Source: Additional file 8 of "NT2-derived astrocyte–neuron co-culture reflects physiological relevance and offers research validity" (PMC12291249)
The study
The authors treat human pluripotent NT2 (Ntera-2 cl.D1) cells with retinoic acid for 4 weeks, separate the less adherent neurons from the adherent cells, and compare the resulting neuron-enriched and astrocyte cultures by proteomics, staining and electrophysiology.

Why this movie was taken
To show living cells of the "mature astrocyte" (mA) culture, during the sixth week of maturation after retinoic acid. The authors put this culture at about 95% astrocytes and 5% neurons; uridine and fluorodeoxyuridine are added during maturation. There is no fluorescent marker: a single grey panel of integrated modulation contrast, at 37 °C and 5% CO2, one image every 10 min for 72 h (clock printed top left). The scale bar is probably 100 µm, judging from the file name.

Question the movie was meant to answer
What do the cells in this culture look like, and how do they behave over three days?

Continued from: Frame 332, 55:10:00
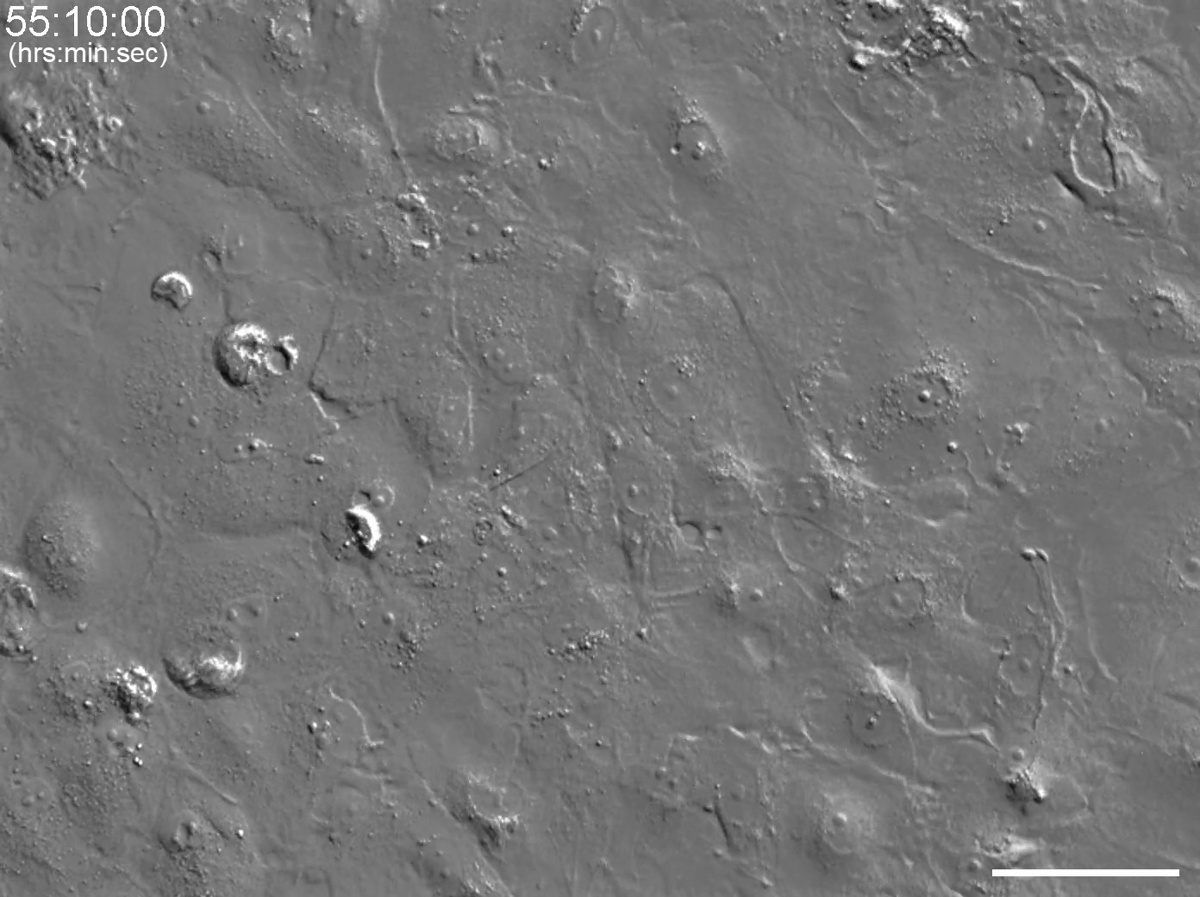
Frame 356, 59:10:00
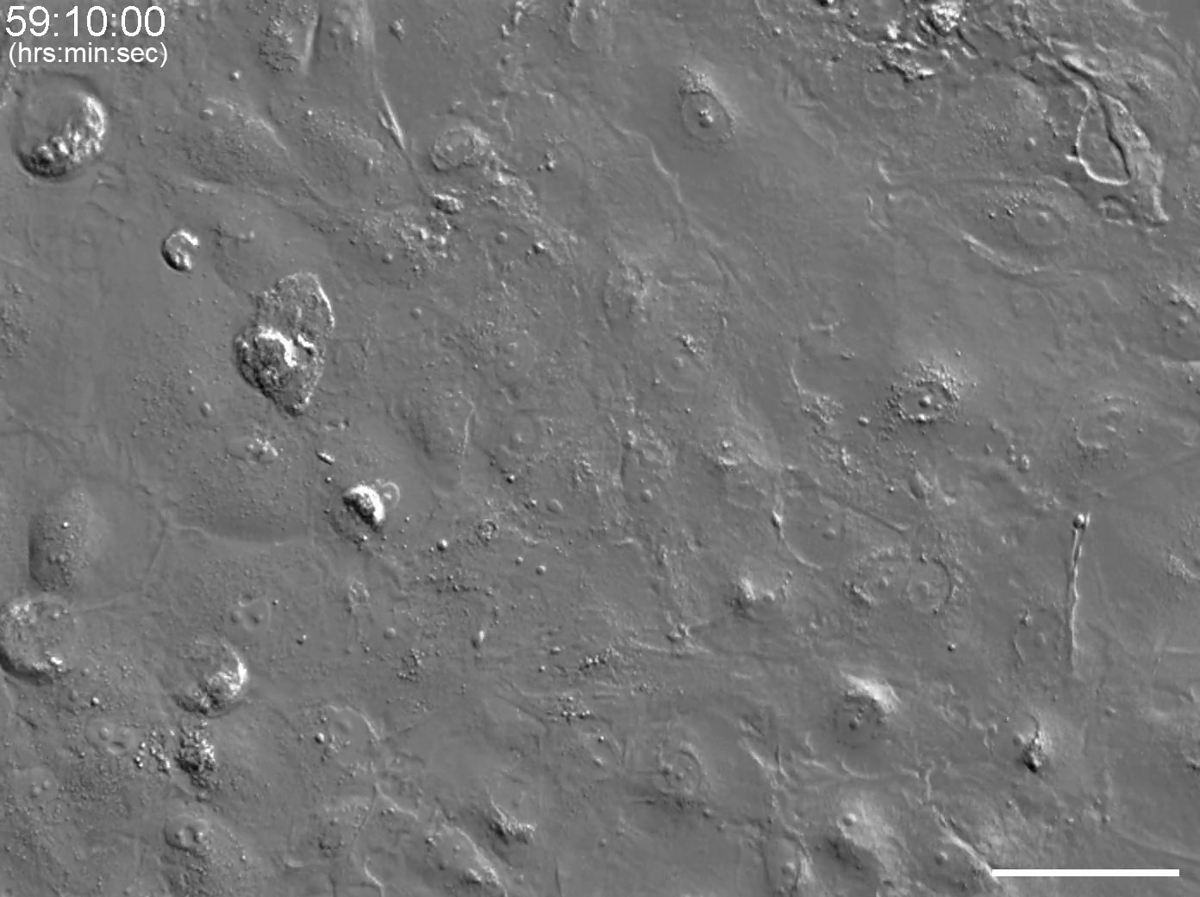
Another flat cell collapses, this one lying beneath the third bean, while the bean itself survives. From 58:20 the flat cell's borders are lost or draw inward, by 58:50 granular material shows above and below the bean, and by 59:10 it is a sharp-edged, granular sheet roughly 75 µm long. The bean keeps its round outline on top of it throughout. The shrunken nucleus that had been beside the bean lies within this sheet, so nuclear condensation probably came before the collapse. Early death with loss of adhesion would explain the sequence; abrupt contraction of a living cell is still possible.

The upper-left mass compacts: it rounds by 55:50, and by 57:10 its granules gather on one side of a clear dome, making it a large fourth bean. A collapsed flat cell can thus become a bean.

The beaded process straightens, shifts sideways and no longer visibly reaches the small compact cell, weakening my idea that it arises there. The neighbouring taut ridge relaxes. At lower left the refractile clump travels about 45 µm while shedding granules, probably disintegrating. I see no division.

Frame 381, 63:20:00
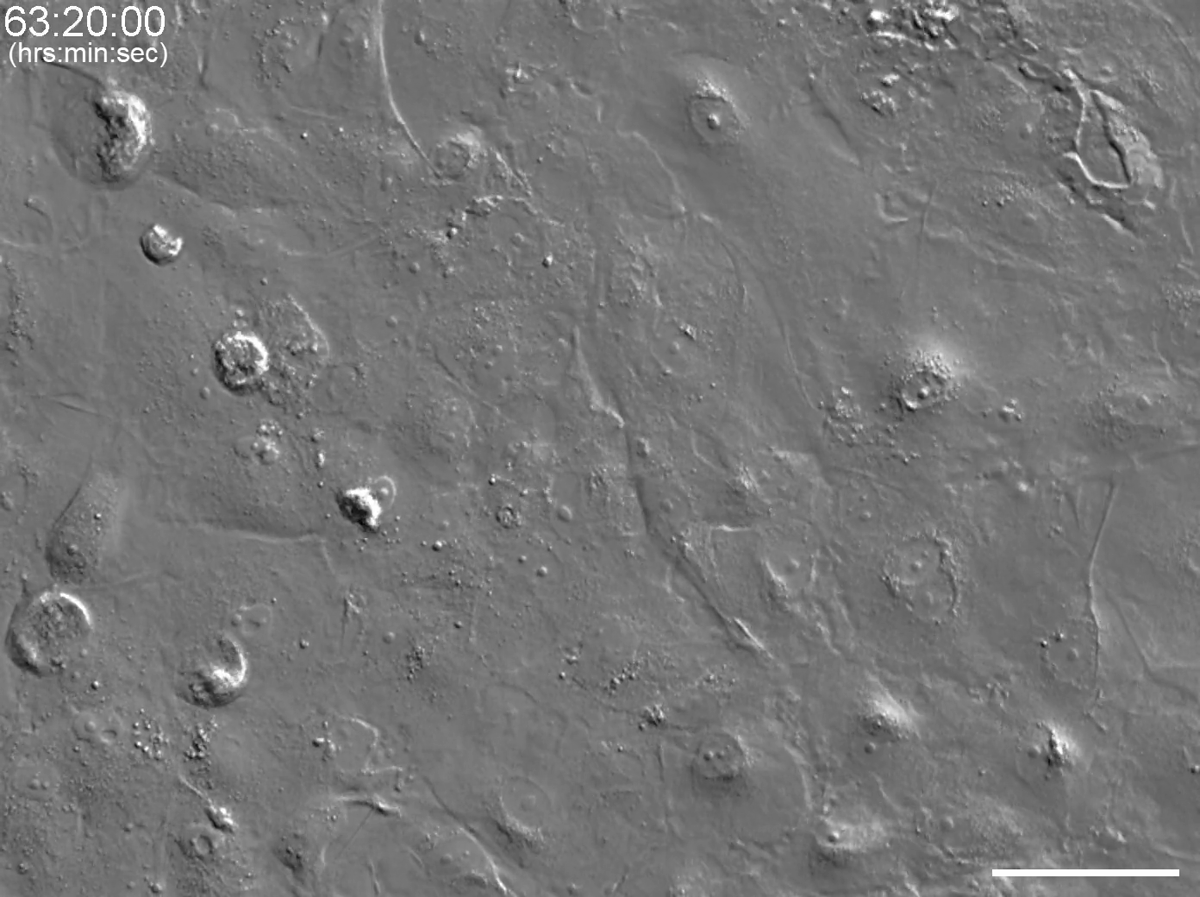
The flat cell that collapsed beneath the third bean has probably died: its granular sheet never crawls or respreads, but fades in place, mostly by 61:20, to a faint ghost. Membrane rupture and loss of contents would explain that, although extreme flattening could look similar. The third bean itself moves off the sheet and stays beside the ghost as a smooth, round, granular body. I see no sign that it engulfs the remains.

The fourth bean stays intact, shifting roughly 25 µm while its granules spread and then gather on the opposite side.

In the centre, a cell edge draws into a taut ridge from about 61:20 and reaches nearly 200 µm, as expected from actomyosin pulling between distant adhesions. The left-margin dome narrows to a teardrop. The beaded process loses its swollen tip and lengthens from about 75 to over 110 µm as it thins; regrowth or stretching would both fit. The lower-left clump scatters further. I see no division.

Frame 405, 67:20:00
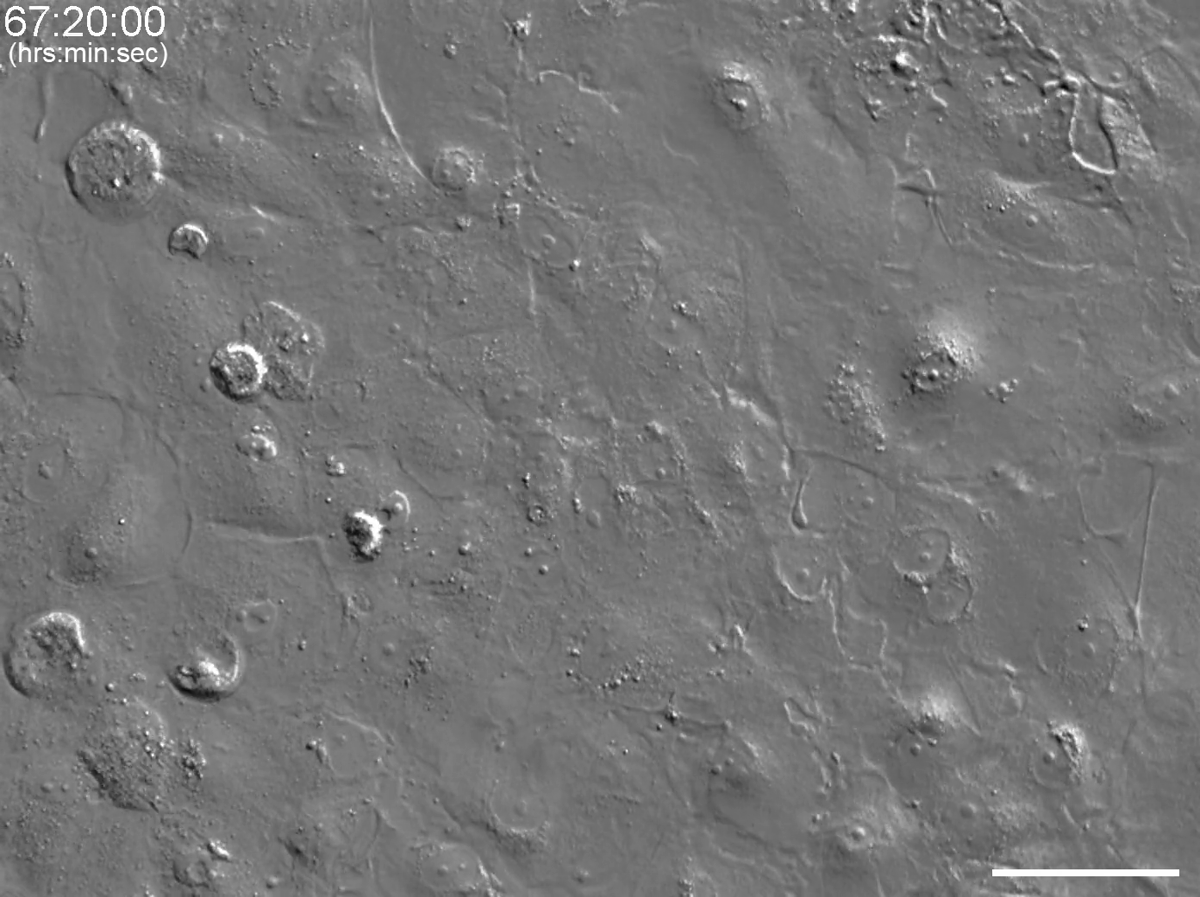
A flat cell at lower left collapses and may be dying in place, the most abrupt event here. Between 65:20 and 66:00 a sharp-edged, granular sheet roughly 60 µm wide becomes distinct where the cells were nearly featureless, and it then loses contrast. Loss of membrane integrity and collapse of the contents would explain this, although sudden retraction remains possible. Both neighbouring beans persist, so neither supplied this sheet; it closely resembles the one that formed beneath the third bean and faded. The third bean itself stays round beside that ghost.

The fourth bean's granules fill its whole body by 64:40 and stay spread, with little further movement; a quiet living cell or slow swelling would both fit.

Elsewhere, tension falls: the long central ridge is gone by 65:20, and the left-margin teardrop flattens into a broad cell with a curved edge, probably respreading. The beaded process tilts and straightens, shifting about 25 µm. I see no division.

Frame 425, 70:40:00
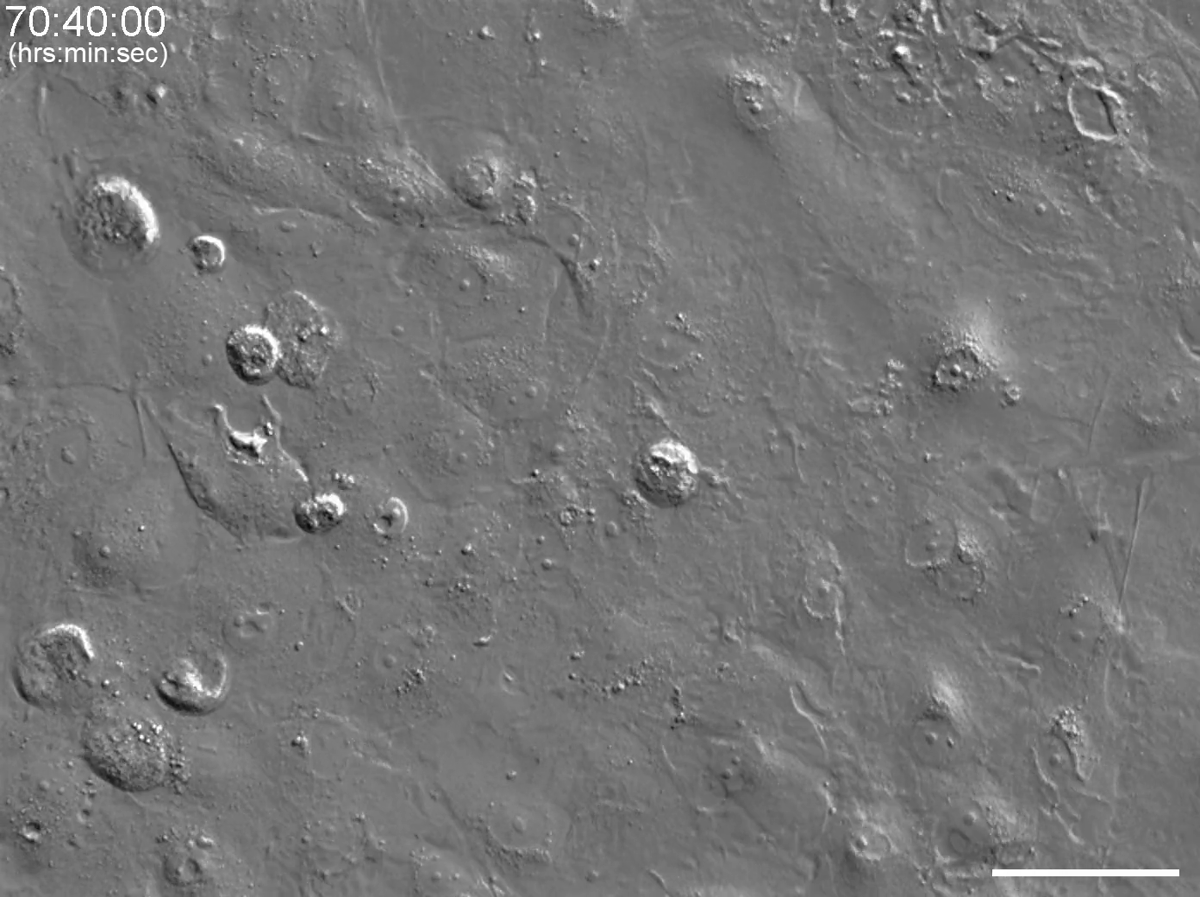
Flat cells are still rounding out of the sheet, probably by rapid actomyosin contraction with adhesion release. In the centre, a cell that is flat at 68:30 wrinkles by 68:40, draws into a taut triangle by 68:50, and stands as a rounded, refractile body about 35 µm wide by 69:00. Strands link it to the contracting upper cells until about 69:30, then that link is lost, as is a short nearby strand. The beaded process at lower right is not involved: it persists, roughly 100 µm long, and meets a second branch at an acute angle beside a granule-ringed nucleus.

Between 70:10 and 70:40, the flat cell below the third bean pulls into a sharp-edged sheet about 80 µm wide, with a horned, notched margin. Its nucleus was already raised and irregular before this, which favours early death over contraction alone. The beans around it persist. The second bean had moved about 25 µm, away from another flat nucleus, by 67:50.

The lower-left sheet has not continued to fade but gathered into a smooth, granular dome, weakening my reading of death in place. The fourth bean moves roughly 30 µm and its granules again collect on one side; a living cell would explain this, but passive shift remains possible. I see no division.

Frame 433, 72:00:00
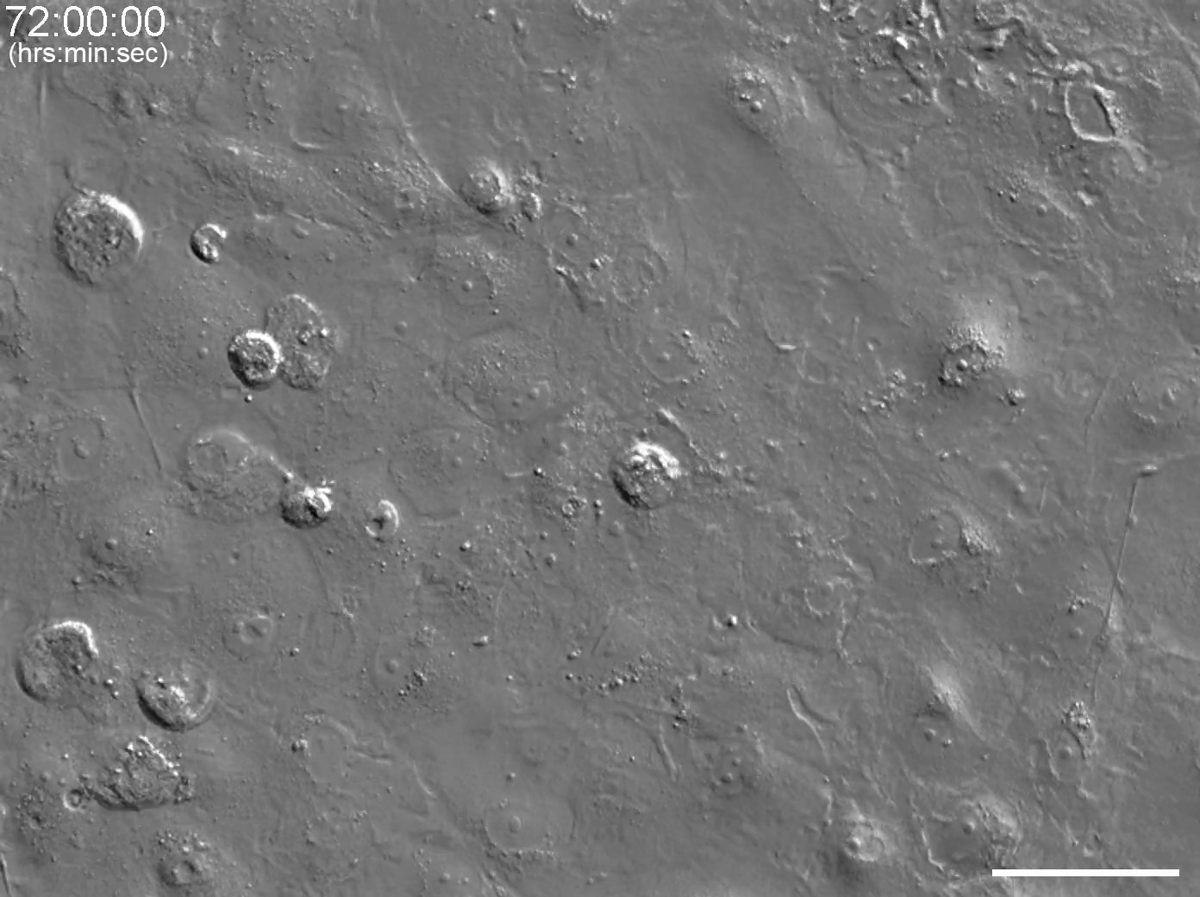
Abrupt retraction of flat cells has more than one outcome. The two latest sheet-like cases now look more like deaths than contractions. The sheet below the third bean shrinks from its horned margin between 70:40 and 71:10, leaving a granular patch around a smooth, nucleus-like ring, then fades to a ghost by 72:00. Loss of membrane integrity and leakage of contents would explain this, although extreme flattening remains possible. The lower-left dome stays smooth until about 71:40, then collapses into an irregular, sharp-edged granular mass by 72:00, restoring my earlier suspicion of death.

Other collapsed cells stay whole. The fourth bean's granules pack to one side by 71:20 and fill the body again by 71:30, so its contents remain mobile, whether moved by the cell or passively. The new central round cell shifts roughly 10 µm without respreading, and the upper cells' taut ridge relaxes by 71:10. The thin process at lower right is still present.

Over three days the culture is thus a mostly resident sheet with recurrent local contraction, abrupt collapse of single flat cells, long-lived rounded bodies and probable cell loss; I saw no division.

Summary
The culture behaves as a thin, mostly resident sheet in which large flat cells keep changing tension and adhesion. Domes and ridges rise and sink over minutes to hours, probably through actomyosin contraction and respreading. One central cell contracted and flattened between about 15:40 and 18:00. Nuclei mostly kept their neighbours but could drift tens of micrometres (lower right, 29:10–34:30). I saw no division.

A second, faster event recurs throughout: a single flat cell loses its spread shape within tens of minutes (00:20–00:50, 15:10–15:40, 33:40–35:40, 39:10–40:30, 52:30–53:10, 58:30–59:10, 65:20–66:00, 68:30–69:00 and 70:10–71:10). Several of these cells remain as rounded, granular bodies whose granules move within a clear dome. The first, from 00:50, can be followed to 72:00; I saw none of these bodies respread into flat cells. Another rounded body appeared at the left margin by 48:40. By 72:00 large rounded bodies are commoner than at the start, mainly on the left.

Probable losses include fragmentation after 06:40 and the collapses of 58:30, 65:20 and 70:10. The first and third of these faded to ghosts; the second gathered into a dome before collapsing again by 72:00.

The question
The movie answers this partly. It shows clearly what most cells look like: very flat, with indistinct borders, oval nuclei, prominent nucleoli and perinuclear granules (00:00, 38:00, 72:00). It also shows local reshaping, modest displacement, rounded bodies (38:00, 55:10, 72:00) and probable death. The flat shape fits astrocytes, but without a marker it cannot establish identity or the 95:5 ratio. Lack of visible division fits antimitotic treatment, although overlapping cells could hide some events. I saw no clear engulfment, and this imaging cannot report electrical or calcium activity. One field cannot show whether the rising number of rounded bodies is typical or caused by imaging stress.

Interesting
First, granules in rounded bodies cross from one side to the other within tens of minutes (for example 48:40–55:10 and 71:20–71:30). This could be cytoskeletal transport, whole-cell rotation, or passive movement inside a swollen, dying cell. I am confident of the redistribution but unsure that the cells are alive, since I saw none respread. Calcein with propidium iodide, actin and lysosome dyes, and confocal imaging would test this.

Second, nuclei may announce collapse. In the flat cell that collapsed at 58:30, the nucleus shrank from about 30 µm long at 36:20 to about 20 µm by 50:20, dented by a growing clear inclusion. The nucleus of the cell that collapsed after 70:10 also became raised hours beforehand. In HeLa cells, apoptosis gave contraction and blebbing, whereas necrosis gave membrane rupture, leakage and abrupt loss of adhesion (PMC12384366); the collapses here share features of both. Death is probable but unproven, and two cases do not prove order of cause. Delayed fluorodeoxyuridine toxicity or light stress could contribute. Annexin V, propidium iodide, caspase and nuclear reporters would help, with controls lacking drug or repeated illumination.

Third, a thin process at lower right lengthens from about 55 to 125 µm between 46:00 and 49:30 and forks. Its tips draw together by 54:50, it shortens, then it passes 100 µm again and persists to 72:00. It could be a neurite, glial process or retraction fibre; my confidence in any identity is low. Staining the same field for βIII-tubulin and GFAP would test it.

